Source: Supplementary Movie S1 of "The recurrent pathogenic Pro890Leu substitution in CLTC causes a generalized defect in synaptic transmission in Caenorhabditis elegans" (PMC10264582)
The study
CLTC encodes the clathrin heavy chain, a coat protein of vesicles used in endocytosis and intracellular trafficking. The authors study p.P890L, found in people with a neurodevelopmental disorder, in primary human skin fibroblasts and in gene-edited C. elegans.

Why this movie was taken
It is the live-imaging part of the fibroblast transferrin uptake assay. Two panels: left "Control" (healthy donor), right "Patient" (heterozygous for p.P890L). Cells were serum-starved for 45 min, then incubated for 7 min with Alexa 488-conjugated transferrin (green), a ligand taken up with its receptor by clathrin-mediated endocytosis; green spots are transferrin-positive vesicles. Each frame is a maximal projection of a confocal XYZ stack. Stacks are about 8 s apart; the legend says 10 min in total, but the methods say 5 min and the printed clocks end at 5:03.860 (control) and 4:48.607 (patient). Scale bar 10 µm.

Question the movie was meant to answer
How do the amount, size, position and movement of transferrin-positive vesicles compare between control and patient cells over time?

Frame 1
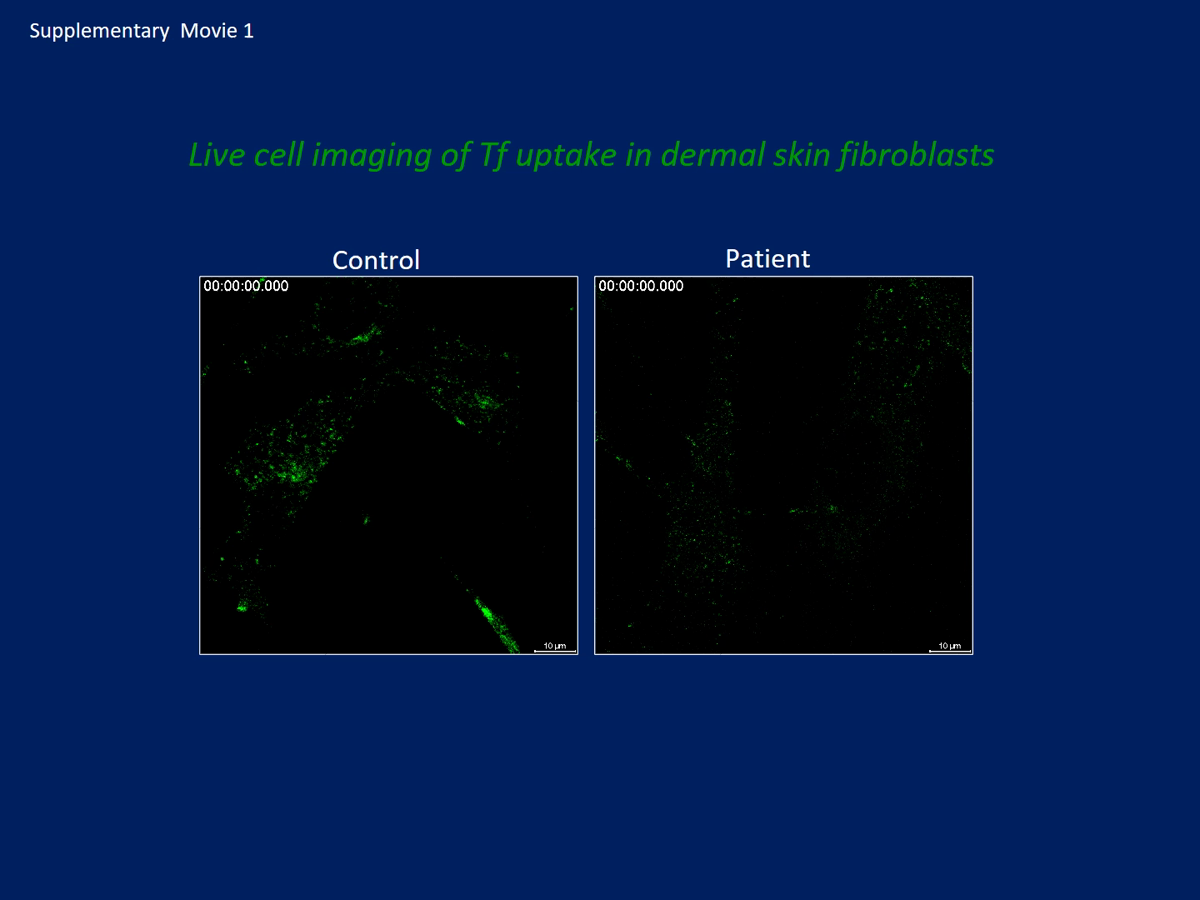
These dermal fibroblasts take up iron by binding transferrin to its surface receptor. Adaptors such as AP2 gather the loaded receptors, and clathrin triskelia, each built on three heavy chains, assemble a coat that helps bend the membrane into a vesicle. From other work, the vesicle uncoats and fuses with early endosomes, where acid releases the iron. Receptor and iron-free transferrin then return to the surface within minutes, either directly or through a recycling compartment usually near the nucleus (PMC4571095). Serum starvation clears unlabelled transferrin from the receptors, so the 7 min pulse reports recent binding, entry and early sorting. The experiment asks whether one p.P890L allele alters this traffic; because heavy chains trimerise, mutant and normal chains could share triskelia.

At time zero, control cells already hold many transferrin-positive structures, scattered through the cytoplasm and concentrated in bright clusters in three cell bodies. In the upper cell the cluster is elongated and lies beside a signal-poor oval, probably the nucleus, so these are probably endosomes gathering in a juxtanuclear sorting or recycling region, though no nuclear marker confirms this. A thin process is also densely loaded, perhaps partly because its cargo is packed into a narrow volume. Patient cells carry fainter, mostly finer puncta. In the broad right-hand cell they already form a loose band and patch around a signal-poor oval, probably its nucleus, but no compact cluster. That fits reduced uptake or delayed inward delivery, but fewer surface receptors or cell-to-cell variation could also explain it.

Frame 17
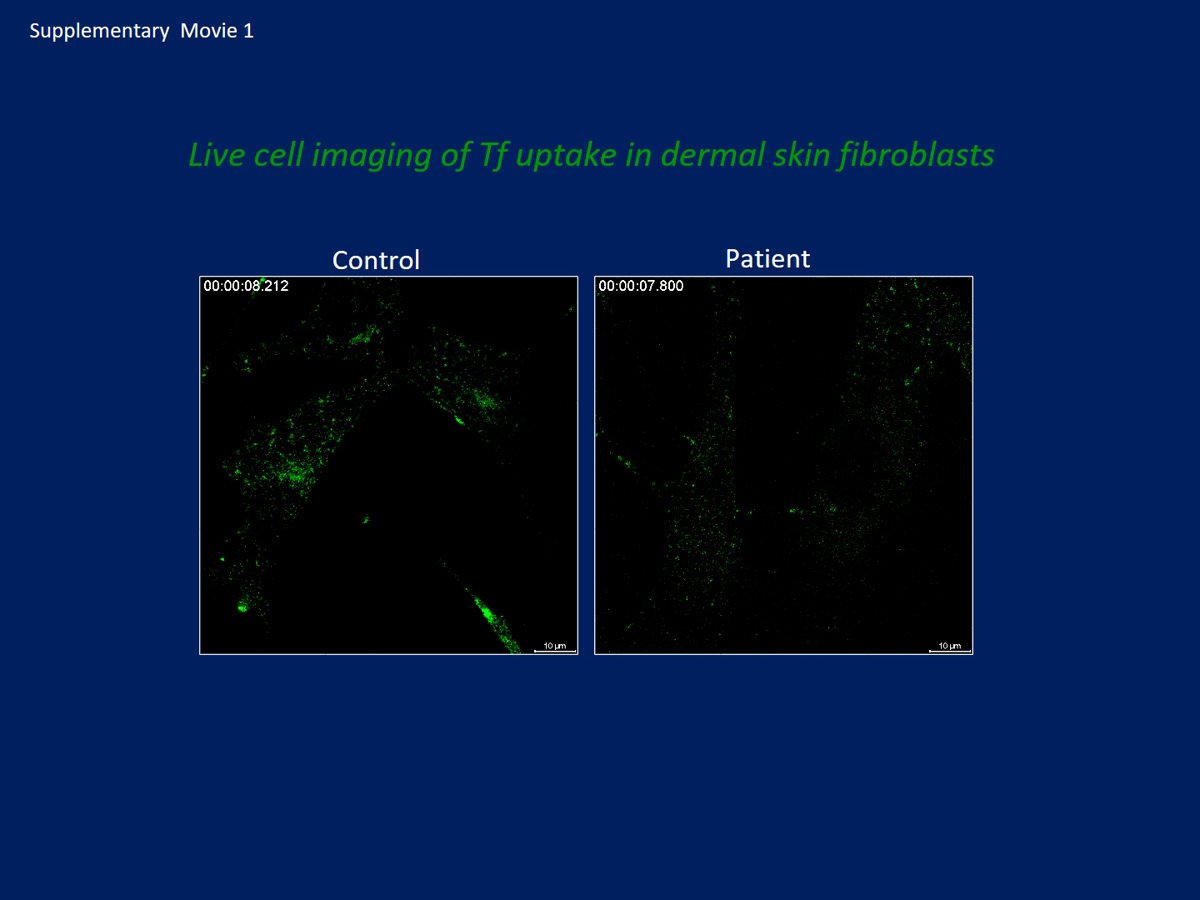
Control cells keep most of their transferrin carriers in place over 8 s while a minority shift. About three in five of the brightest puncta have a counterpart within 0.7 µm of their earlier position, and all three clusters stay put. From other work, early endosomes mostly make short movements and pauses with occasional long runs (PMC3167862), so a largely stationary population with some displaced members is expected, and the clusters are probably maintained by exchange of carriers. With one stack every 8 s, the paths and speeds of the displaced carriers cannot be assigned. A few bright accumulations, at cell edges and in the loaded process, barely move and may be tethered or crowded.

Patient puncta remain fine and without a compact cluster; nearly half of the brightest are found again in the same place. Transferrin signal rises in both samples, by about a third in control cell bodies and a half in patient ones. Clathrin-coated pits take about a minute to mature in 3T3 fibroblasts (PMC2731173), so so large a gain in 8 s is more likely a change in detection than a burst of uptake.

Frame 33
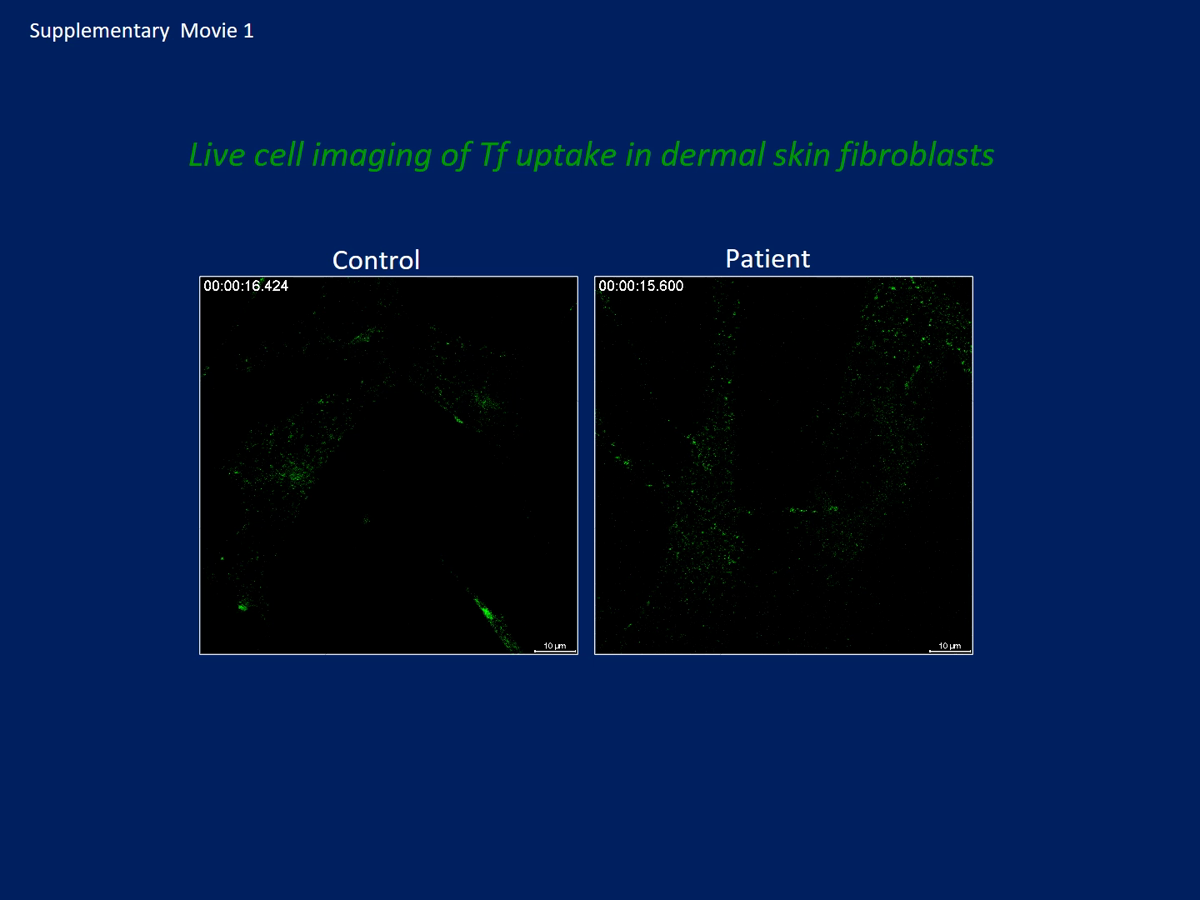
The control cells show less transferrin signal almost everywhere, but they have probably not emptied their endosomes in 8 s. Receptor recycling typically takes minutes and would not be expected to dim three cell bodies, a process and an isolated spot together. Acidification is also a poor explanation, because Alexa 488 is stable across this pH range (PMC5566985). The same puncta remain as well resolved as before, with the faintest losing about three quarters of their signal and the brightest about half, which fits lower excitation or detection better than defocus. The juxtanuclear clusters, edge accumulations and loaded process remain in place, so the endosomal layout persists while the faintest peripheral carriers drop below detection.

Patient cells keep their overall signal and so, for this stack, look brighter than the control cells, which shows how unreliable total brightness is over short intervals. A row of puncta near the middle cell is more continuous, perhaps carriers lined up along a thin process or microtubules. Below the upper cell's densest region, two bright transferrin structures about 5 µm apart are now joined by a faint line. They could be the ends of one tubular endosome or two endosomes on the same track. Patient puncta are therefore less uniformly fine than I described, but still form no compact cluster; vesicle position is the safer comparison.

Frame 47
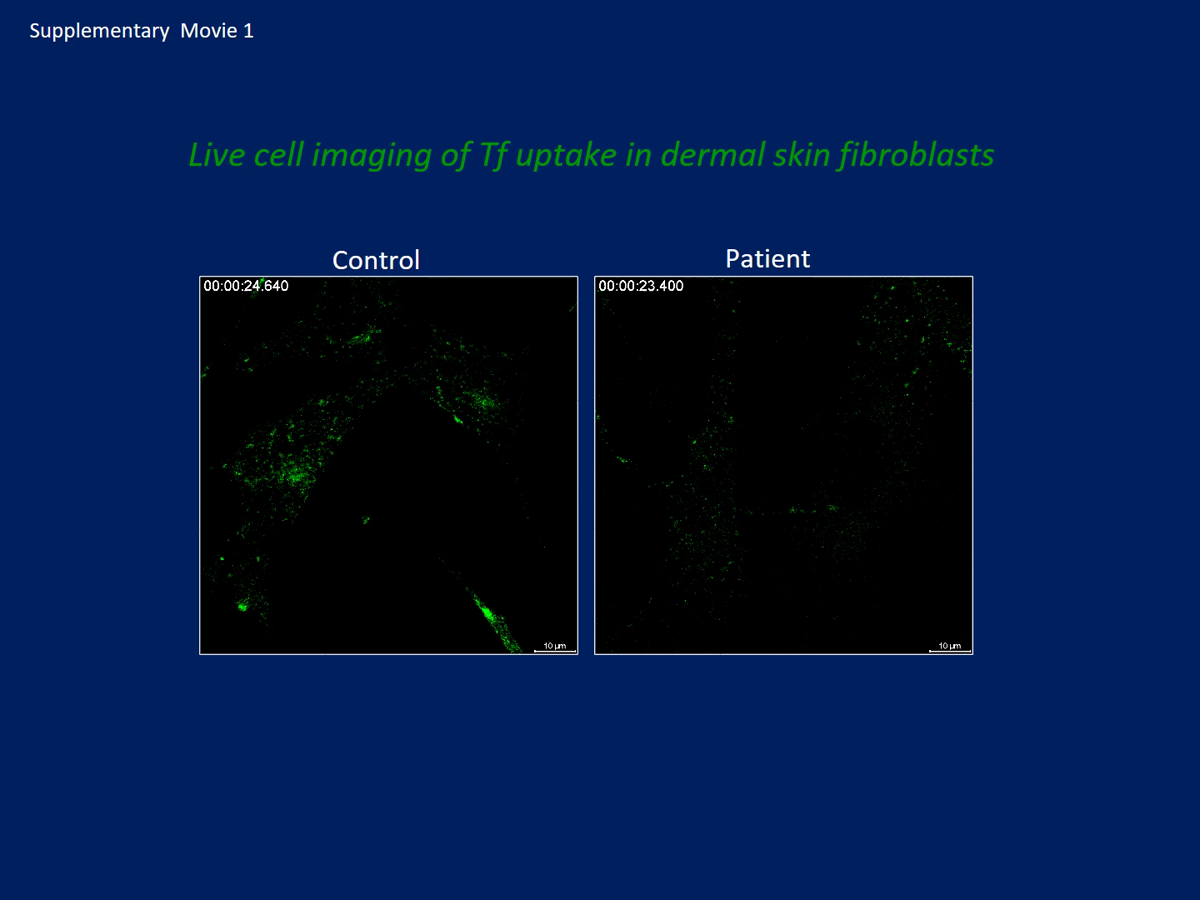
Control cells have kept their transferrin cargo. The scattered carriers that faded in the last interval are visible again across all three cell bodies, around the same juxtanuclear clusters, edge accumulations and loaded process. Uptake could not refill whole cells in 8 s, and the isolated spot between the cells recovers with them, so the dimming was a fluctuation in detection rather than release or bleaching.

Patient cells dim together over the same interval, far too fast and evenly for recycling. Their larger puncta remain in the upper cell and along the row near the middle cell, but that row is patchier, so its earlier continuity may have reflected brightness rather than carriers lining up.

The distribution is more informative: control clusters persisted when dim, whereas patient cells showed no comparable cluster even when brighter. This is compatible with altered endosomal delivery or positioning, though differences between cells remain possible.

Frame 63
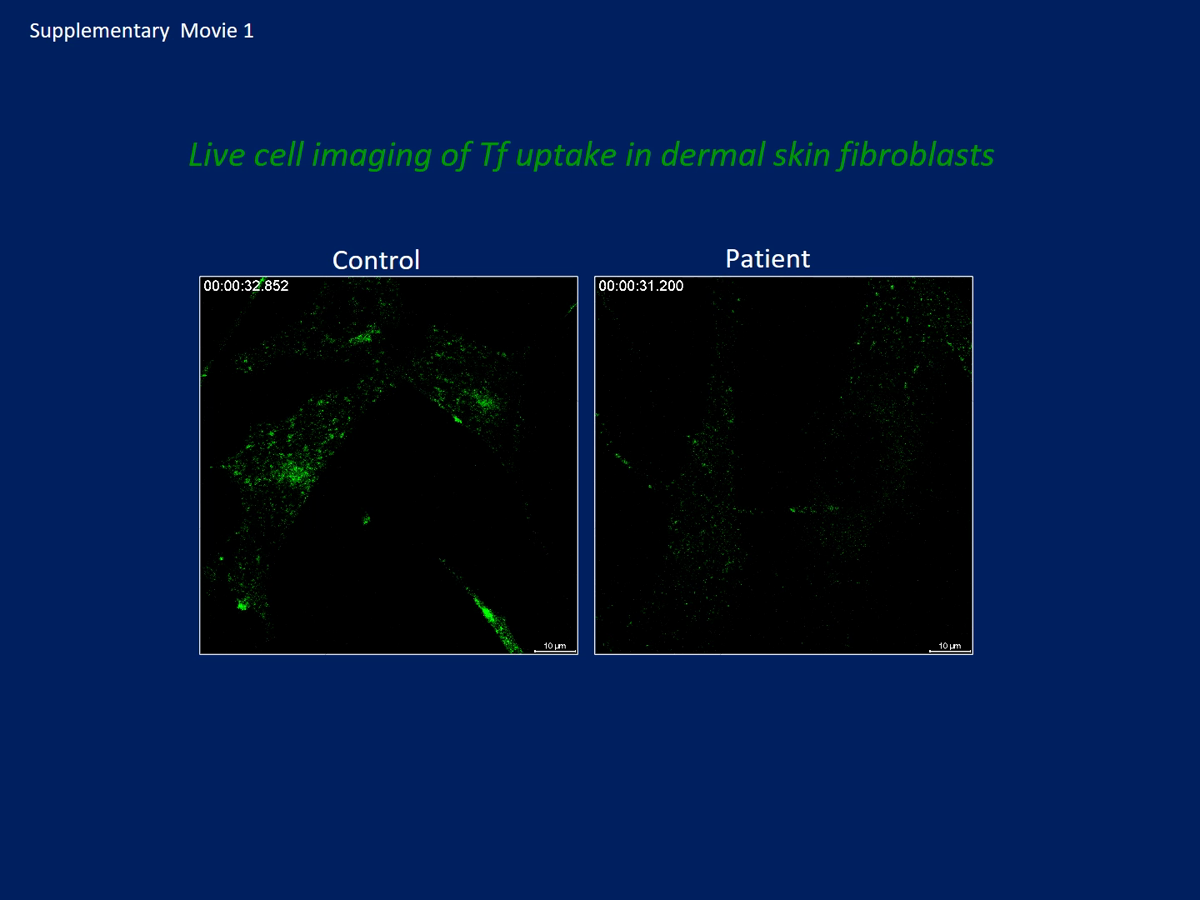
Both fibroblast samples hold their transferrin in the same endosomal layout, so this interval shows no detectable net uptake, release or relocation. Fine puncta now fill out the control cell bodies and the broad patient cells, but cargo cannot enter whole cells together in 8 s, so a detection fluctuation remains likelier than a burst of endocytosis.

The clearer view shows how much cargo sits in small, dispersed structures. These could be early or recycling endosomes, or receptors still in surface clathrin pits; a maximal projection merges surface and interior. Control cells also keep their juxtanuclear clusters, whereas patient cells still show none comparable, so low visibility of fine puncta alone does not explain that difference.

The patient row beside the middle cell looks continuous again as the signal recovers, supporting a brightness effect. Another line of puncta at the far left probably marks a thin process whose carriers are confined to its length.

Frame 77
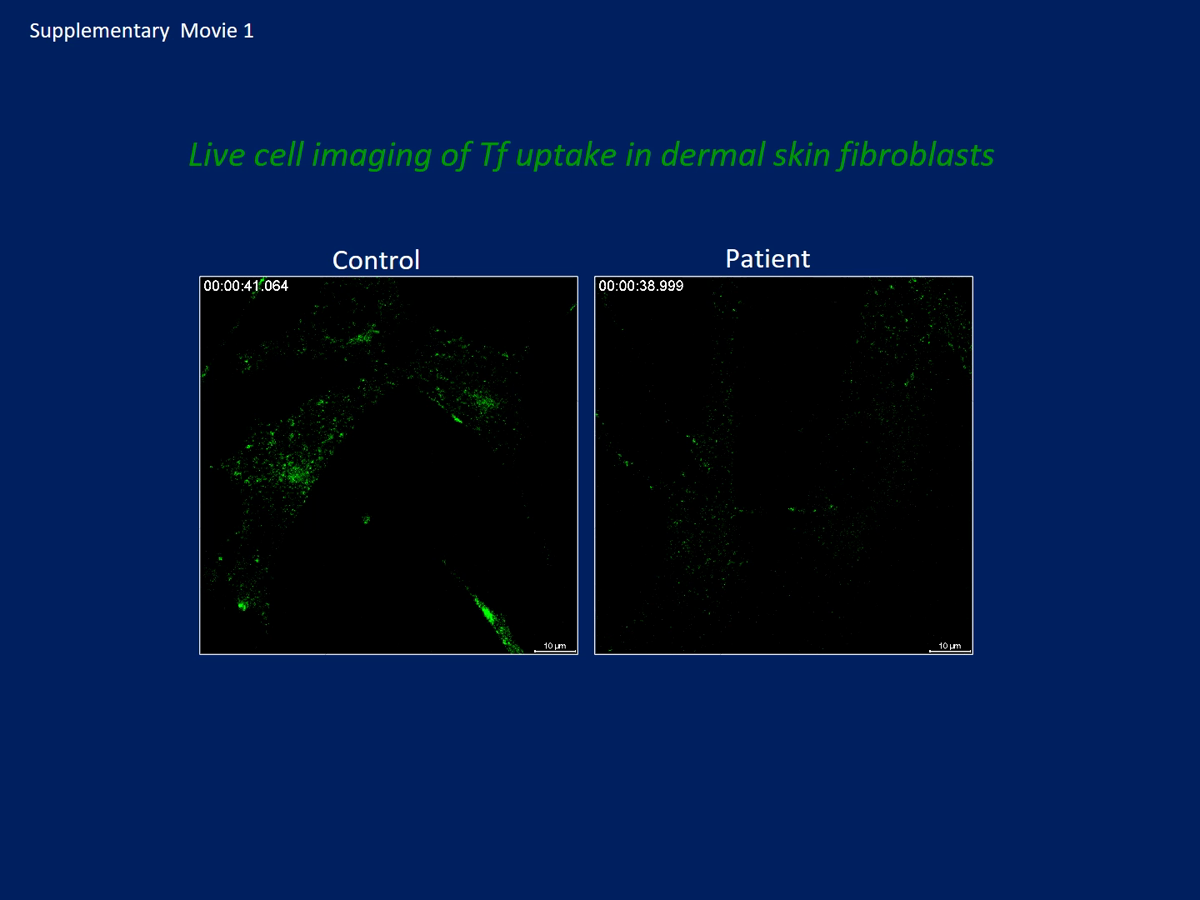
Neither fibroblast sample shows a net change in transferrin traffic here: fine puncta thin out in both, again too fast and evenly for recycling. The control and patient clocks advance at different intervals, so the samples were probably recorded separately, and their fading together here is probably coincidence.

Over 41 s, the control cells have kept their juxtanuclear clusters, as expected if carriers arrive and leave at similar rates. The accumulation on the right-hand cell's lower edge has not stayed still: it has slid about 0.9 µm along the margin, toward the narrow end where the cells meet, while the isolated spot shows no such shift. At about 1.3 µm/min this is far slower than a microtubule motor run but within the range of actin-driven transport of surface-bound particles in other cells (PMC2518865). It is about 2 µm long, far larger than a single clathrin-coated pit (roughly 0.1-0.2 µm), so it is more likely folded surface membrane, crowded endosomes or a clathrin plaque than one vesicle forming.

Patient cells retain their larger scattered puncta, and the row beside the middle cell keeps its brightest spots while the cell bodies dim, still without a compact cluster. About half of the brightest patient puncta can be found again in the next stack, but the rest cannot, so slower movement cannot be inferred.

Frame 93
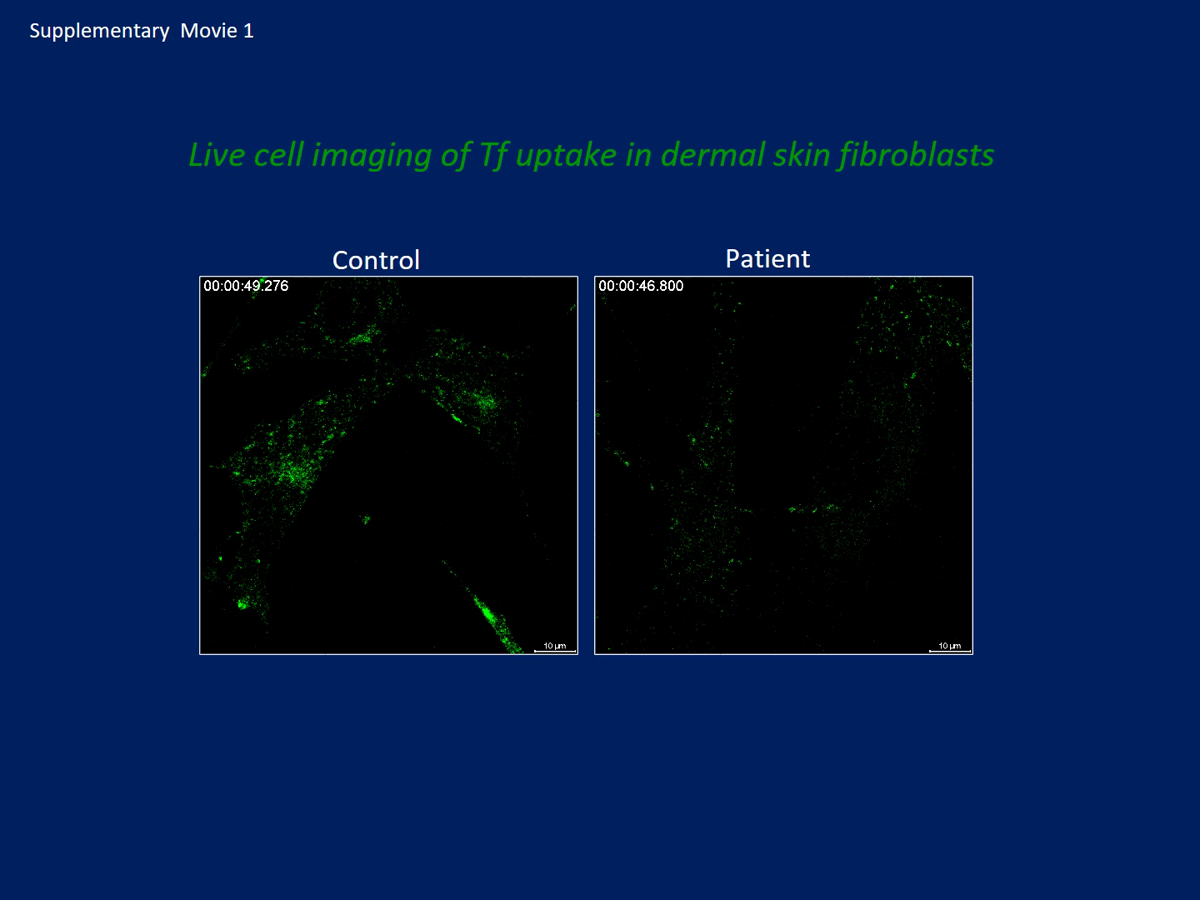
Both fibroblast samples keep their transferrin in the same endosomal layout, with no net uptake or release I can detect. Fine puncta reappear throughout control and patient cells, but this repeats the earlier brightness swings and is not a wave of endocytosis. The patient row beside the middle cell fills in again with them.

In the upper control cell, puncta now outline the signal-poor oval more completely, and the elongated cluster lies against its lower edge. This strengthens the case that the oval is the nucleus and the cluster a juxtanuclear sorting or recycling compartment. The broad patient cell at upper right also shows more of its outline, yet its carriers remain dispersed.

In other cells, transferrin typically reaches the juxtanuclear recycling compartment within about 5-15 min of uptake. If patient delivery is merely delayed, a cluster might still form later in the movie; continued absence would fit low cargo or altered positioning better, though neither outcome would be decisive.

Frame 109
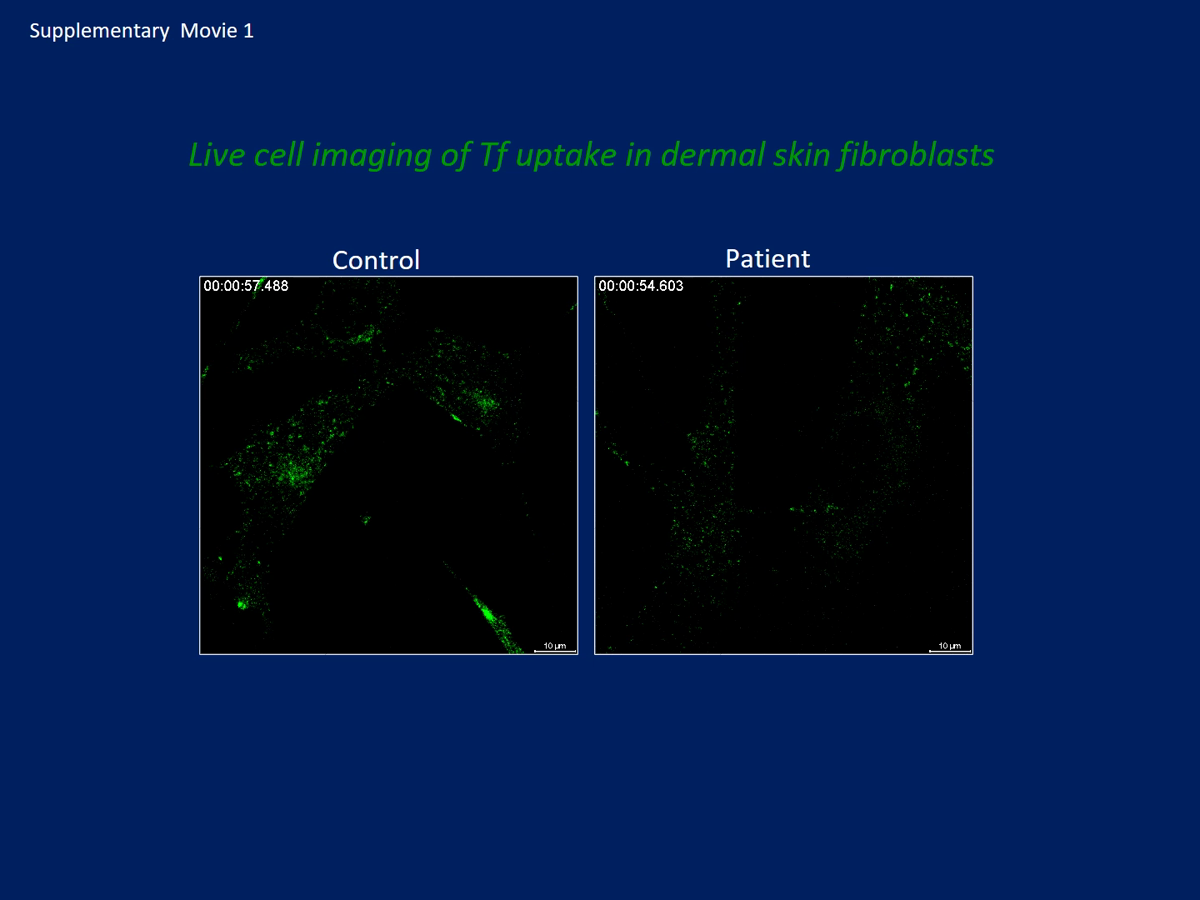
Both fibroblast samples hold their transferrin in the same endosomal layout, with no net uptake, release or inward delivery I can detect. In control cells, fine puncta thin modestly around the juxtanuclear clusters, within the usual flicker. The clusters have now kept their positions for nearly a minute, longer than a carrier needs to cross several micrometres on microtubules in other cells, which fits a continuously exchanging compartment, though exchange itself is not resolved.

The isolated control spot lying between the cells has not moved either. No cell body is visible around it, so it may be a membrane remnant or transferrin stuck to the substrate, and should not be counted confidently as an endosome.

Patient puncta remain dispersed, still without a central cluster. The row beside the middle cell thins while fine puncta in that cell stay visible, so overall dimming may not fully explain its breaks; some carriers could have moved or left the detectable range.

